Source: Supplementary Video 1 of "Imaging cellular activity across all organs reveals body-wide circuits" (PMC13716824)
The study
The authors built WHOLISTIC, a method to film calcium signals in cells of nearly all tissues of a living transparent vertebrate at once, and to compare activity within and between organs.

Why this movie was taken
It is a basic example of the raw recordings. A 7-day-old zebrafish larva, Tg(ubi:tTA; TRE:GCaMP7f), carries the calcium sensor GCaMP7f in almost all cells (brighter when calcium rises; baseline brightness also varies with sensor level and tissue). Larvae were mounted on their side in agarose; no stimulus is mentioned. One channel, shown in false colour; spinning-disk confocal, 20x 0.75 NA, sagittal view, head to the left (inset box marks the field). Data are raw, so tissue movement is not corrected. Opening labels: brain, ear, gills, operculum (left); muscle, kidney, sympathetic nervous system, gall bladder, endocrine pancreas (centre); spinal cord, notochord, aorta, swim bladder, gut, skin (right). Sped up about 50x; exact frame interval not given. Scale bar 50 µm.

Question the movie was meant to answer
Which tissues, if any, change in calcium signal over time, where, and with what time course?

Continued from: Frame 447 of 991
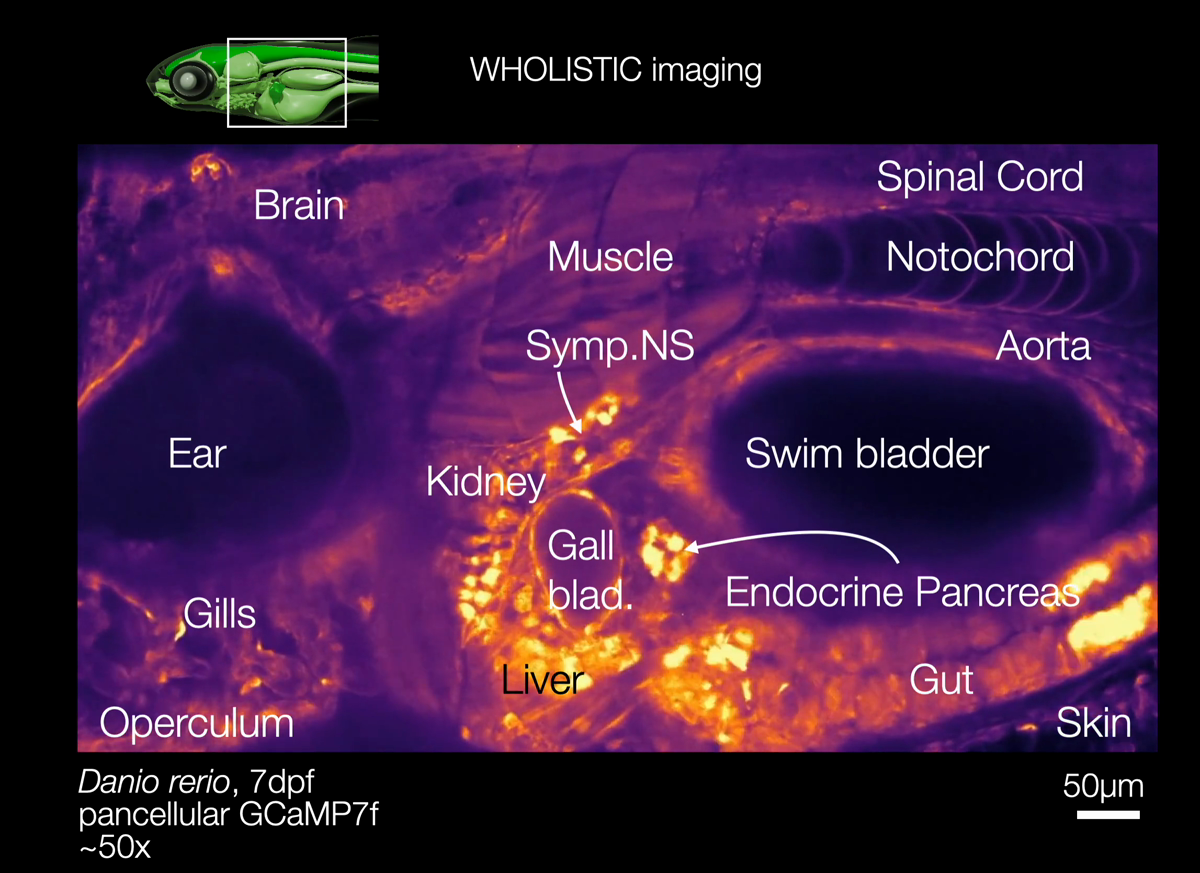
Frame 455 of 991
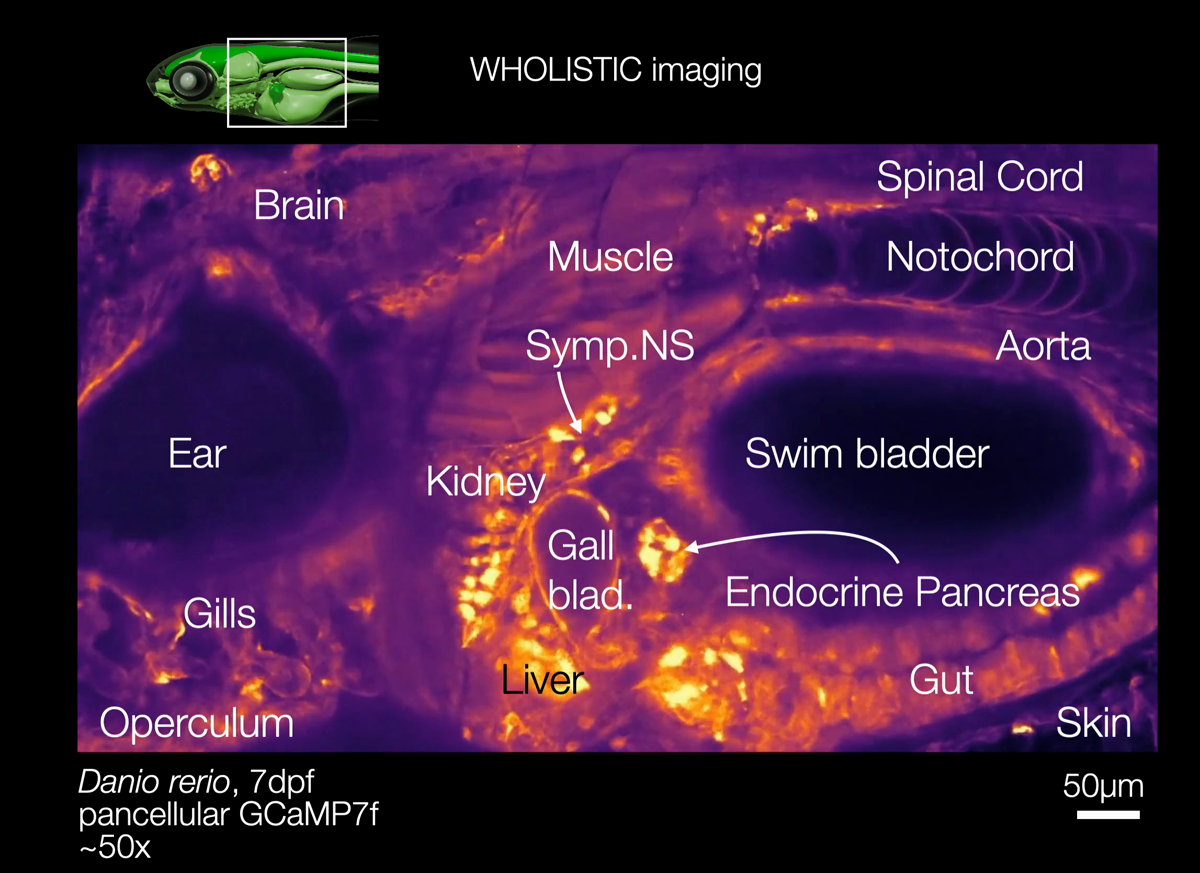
Trunk muscle is active again in a bout weaker than the first, and so far no sympathetic rise accompanies it. Fibres in several segments brighten together and are already dimming by the end, while the sympathetic cells continue to fade. Muscle activation and sympathetic firing therefore need not begin together; perhaps only stronger or longer efforts raise arousal at once, or the response to a weak bout comes later.

At the same step, cells at the spinal cord–notochord border light up around the notochord's front tip, and they stay bright as muscle dims. Ventral cord neurons, including motor neurons or cells that sense bending, could do this. Because a thinner line beneath the notochord brightens too, my ventral-cord reading may be too narrow: notochord sheath cells could contribute, or a small shift may bring bright cells into the optical section.

The posterior gut flare collapses abruptly as epithelial columns sharpen and the islet and liver patterns change. Calcium may have fallen, but movement with the contraction probably contributes, so this ending cannot time calcium clearance.

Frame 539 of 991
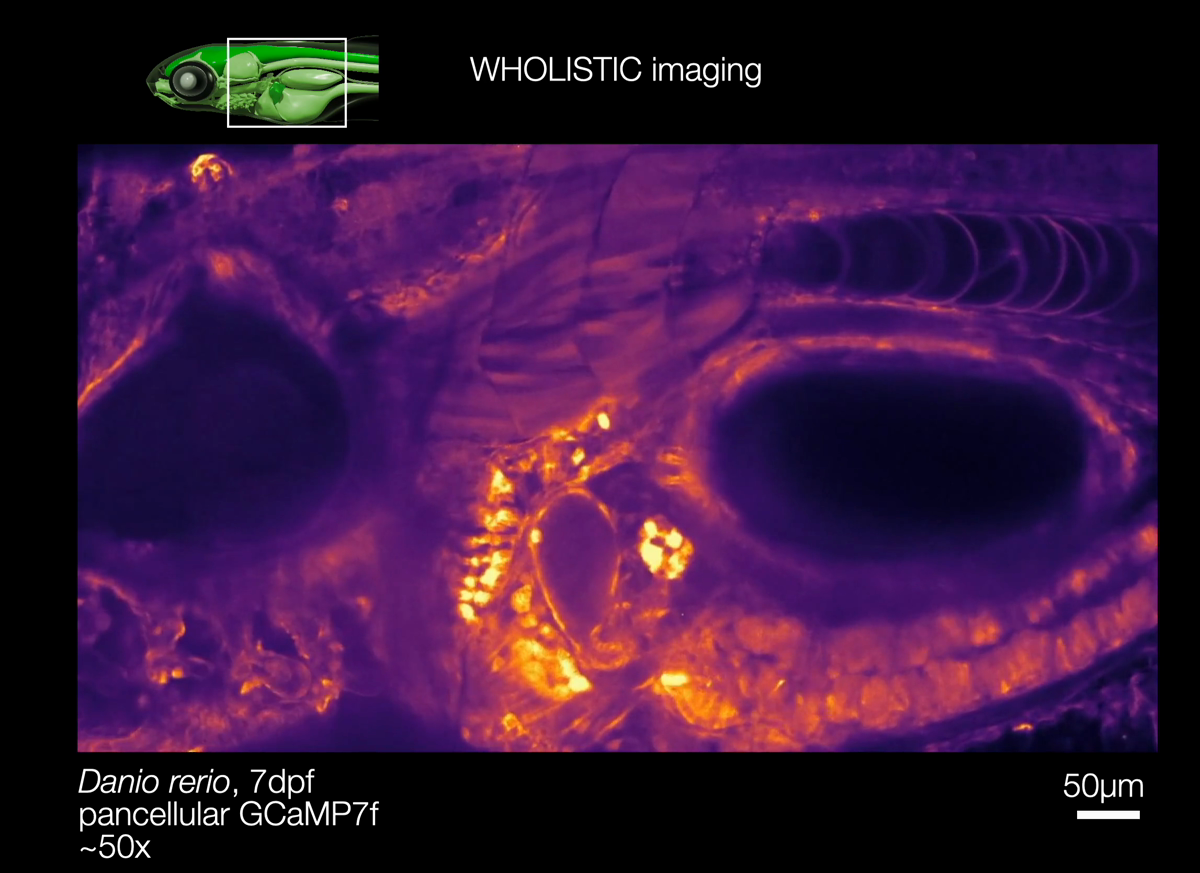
The sympathetic neurons fire again as a group, this time with no comparable muscle burst. Part of their row brightens a few recorded images after the weak bout and dips; then, about nine images after it, the whole row becomes almost continuous and the lower group joins. Both fade over a longer stretch, the lower group slightly first. They may respond to the bout after a delay, or to a separate internal drive.

The islet again dims and recovers. Its cells fade soon after the bout, during the row's partial rise and well before its main one; they stay dim while the row is bright, then many brighten as it fades. Noradrenaline restraining beta cells, followed by rebound, could produce this, but the early onset and only two episodes leave it a correlation, and a small focus shift could add to the dip. Granular tissue at the kidney label brightens before the main sympathetic rise and dims as the row peaks, so it is probably a different cell group.

The spinal cord–notochord border cells dim before the sympathetic peak, so their activity follows the bout more closely. Anterior gut cells flare locally and subside while the posterior gut stays comparatively even, supporting local epithelial control.

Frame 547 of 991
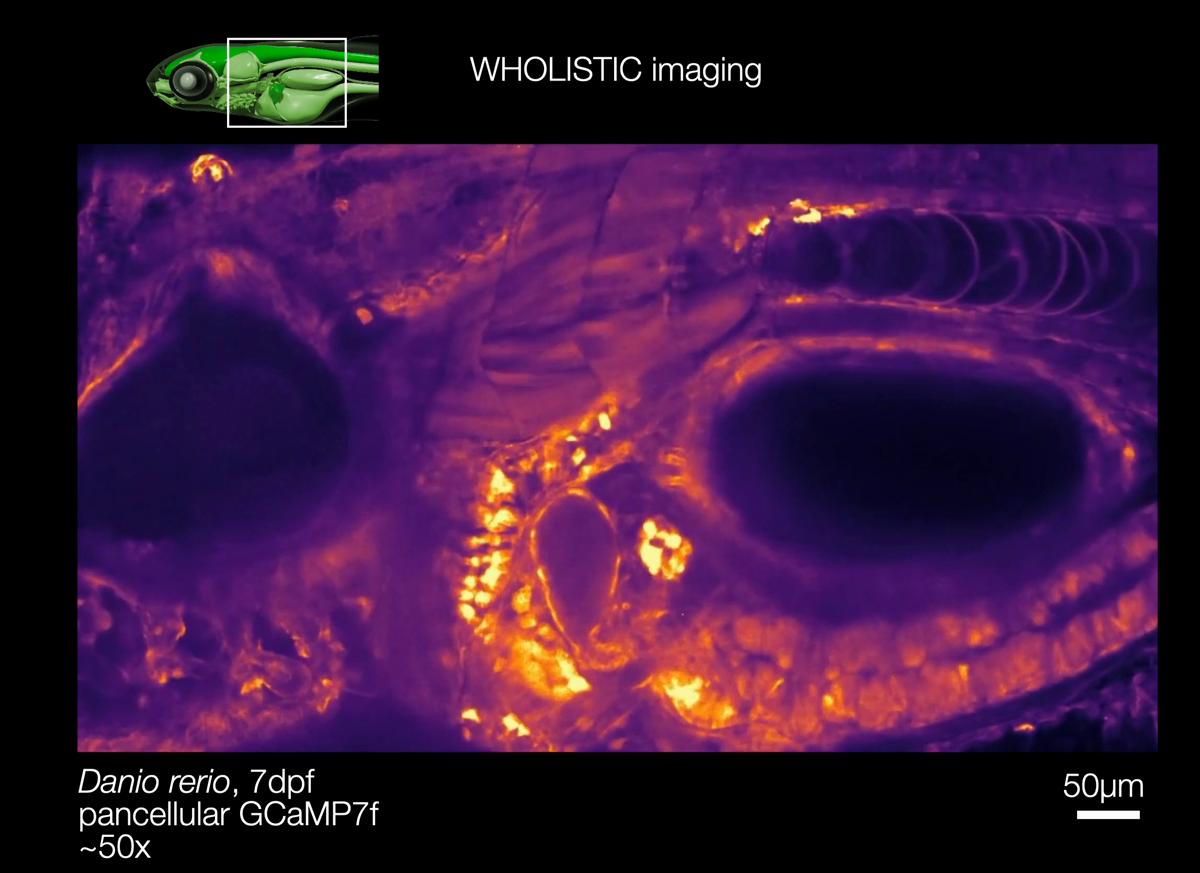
Trunk muscle fires another brief burst, and the cells bordering the front of the notochord respond again, on a slower course. Fibres across several segments brighten together while their boundaries stay nearly in place, then return close to resting calcium, as expected when a short contraction ends and SERCA refills the stores.

The cells between spinal cord and notochord light up with the burst but become brighter still as muscle dims, and a spot beneath the notochord follows. The notochord outline barely moves, so a focus shift is unlikely to explain this second coupling. The lag weakens my motor neuron suggestion: cells responding to bending or strain, such as notochord sheath, floor plate or sensory cord cells, now seem at least as likely.

The sympathetic row and islet show no clear response yet; after the last bout the sympathetic rise came late, so it is too early to call them unrecruited. Gill filaments change outline, probably by moving, and a few anterior gut cells flare locally.

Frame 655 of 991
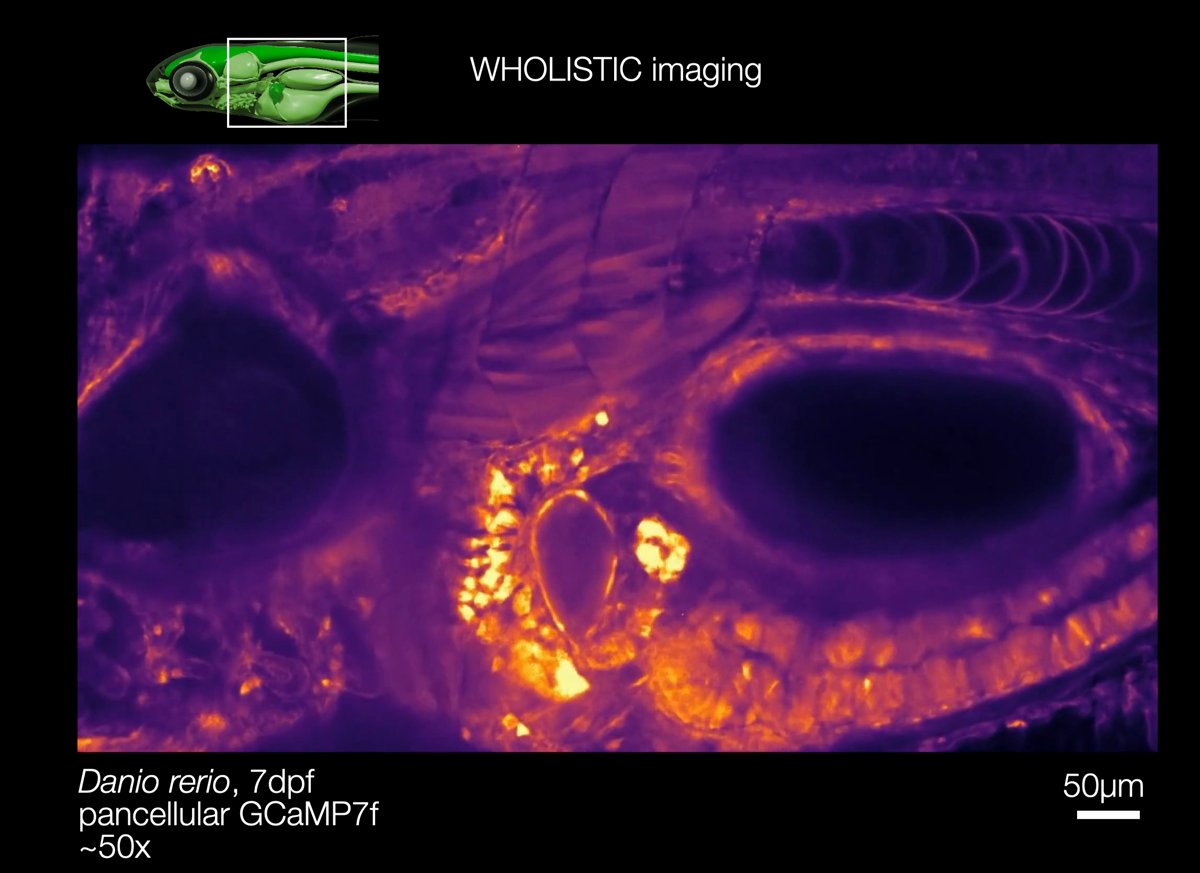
The sympathetic neurons do fire after this bout, but late: their row fills in while muscle stays quiet, peaks about nine recorded images after the burst, then fades slowly into a few bright cells; the lower group joins only weakly. A delayed rise after two weak bouts suggests a link to movement, although the first, stronger bout recruited them almost at once. Slow central arousal or sensory feedback could set the delay.

Trunk muscle then fires a third weak bout, only about a quarter as large as the last and lasting one image, while tissue outlines shift slightly. No sympathetic rise follows by the end, so such a faint effort may not be enough. The notochord-border cells, mostly dim by the sympathetic peak, respond faintly to this bout and stay raised for several images after muscle relaxes. The islet dips only modestly, then its cells brighten toward the end without a matching sympathetic episode, weaker support for inhibition and rebound.

The gut epithelium signals at two scales. Both posterior walls brighten together and then fall with muscle quiet, strengthening calcium release as the cause over movement. Separate cells flare in the lower wall, then in the wall facing the swim bladder, while neighbours stay near baseline; these could be enteroendocrine cells or enterocytes with isolated calcium release. Gall bladder epithelial cells also brighten transiently.

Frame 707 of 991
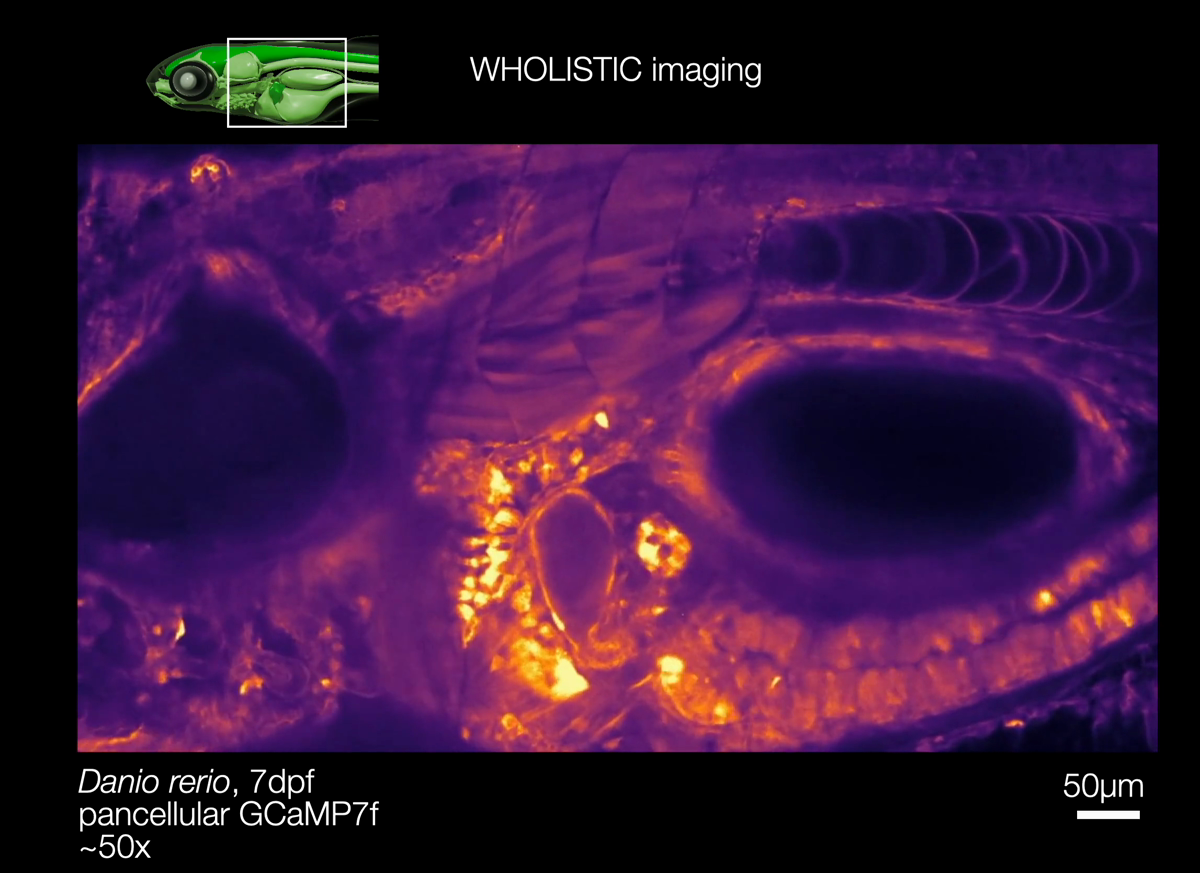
The gut epithelium now shows its most sharply defined calcium events. Small groups of cells flare at several sites along the posterior gut, each time in both walls, directly opposite one another across the narrow lumen: first toward the tail end of the view, then at two separated sites at once, then in the widest group, back toward the tail end. Each lasts only one or two recorded images; by the end the earlier groups are near baseline and the last has partly subsided, leaving bright cells mainly in the wall nearest the swim bladder. The columns hardly move and muscle stays quiet, so calcium release is much more likely than sliding tissue. Facing pairs suggest a shared luminal trigger, such as nutrients, bacteria or ATP, or one ring of coupled cells cut twice by the section. Single cells flaring as well show that pairing is not required.

Granular tissue at the kidney label, beyond the head end of the sympathetic row, brightens slowly, without a muscle burst or the whole row filling in; it could be kidney or another sympathetic group. Islet cells dim late, but without a full sympathetic episode, so the inhibition idea gains little. Most of the gall bladder epithelium also quietens.

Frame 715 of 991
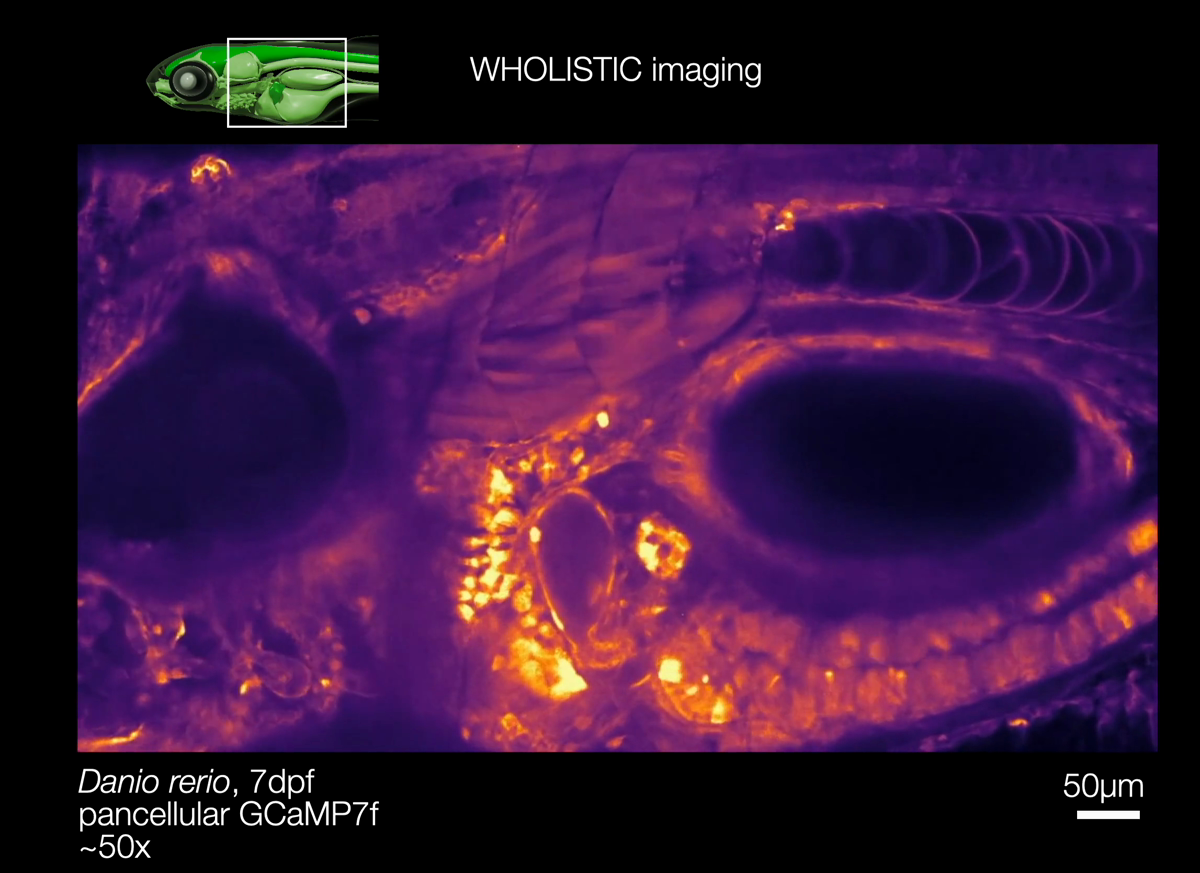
Trunk muscle fires another weak burst: fibres in several segments brighten together, segment boundaries barely shift, and calcium is almost back to rest by the end. Small spots within the spinal cord above the notochord brighten with the fibres and fade with them, the time course expected of spinal neurons taking part in the motor command, although slight movement could also bring cells into the section.

The notochord-border cells again follow differently. Those further tailward brighten and dim with muscle, while those at the front tip become brightest after it relaxes. This repeat fits a slower response to bending or strain, and the border probably holds more than one cell type.

The sympathetic row and islet show no clear response yet; after earlier weak bouts the sympathetic rise came late or not at all, so this is too early to judge. One gall bladder epithelial cell lights up and stays bright. Facing gut walls at the tail end of the view flare and partly subside; the coinciding contraction makes local calcium release less certain here. Gill and opercular tissue shifts, probably by movement.

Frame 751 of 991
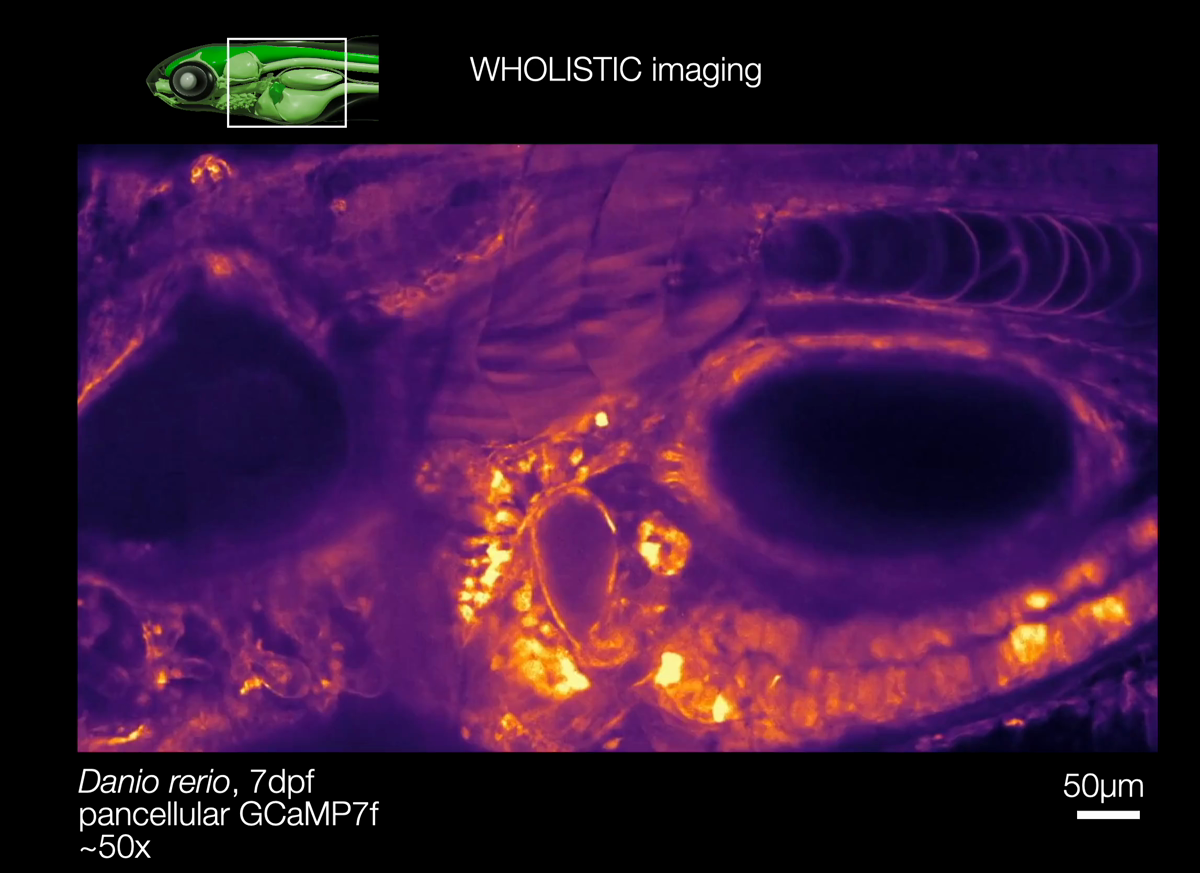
The posterior gut epithelium again raises calcium in facing groups of cells, first with trunk muscle quiet, so body contraction is not needed to trigger these events. One group flares in both walls and largely subsides at the next step, except for a cell facing the swim bladder that fades more slowly. Shared onset with unequal decay suggests a common trigger, perhaps luminal or enteric, while each cell clears calcium at its own pace. Later, a small facing pair flares mid-gut together with a very faint, one-image brightening of trunk muscle, and two neighbouring sites further tailward flare at the next step, again involving both walls, with little activity in between. That argues for separate local events rather than one continuous wave, although slight movement could have helped trigger or reveal these last ones.

The notochord-border cells fade gradually to near baseline, completing their slow response to the last clear bout. The sympathetic row has still not filled in, although the delay seen after earlier weak bouts has passed, and it loses some bright cells; weak bouts therefore do not always recruit it. The islet also dims, without the sympathetic rise that inhibition would require. The bright gall bladder cell quietens while epithelium on the opposite side brightens, so these signals remain local too.

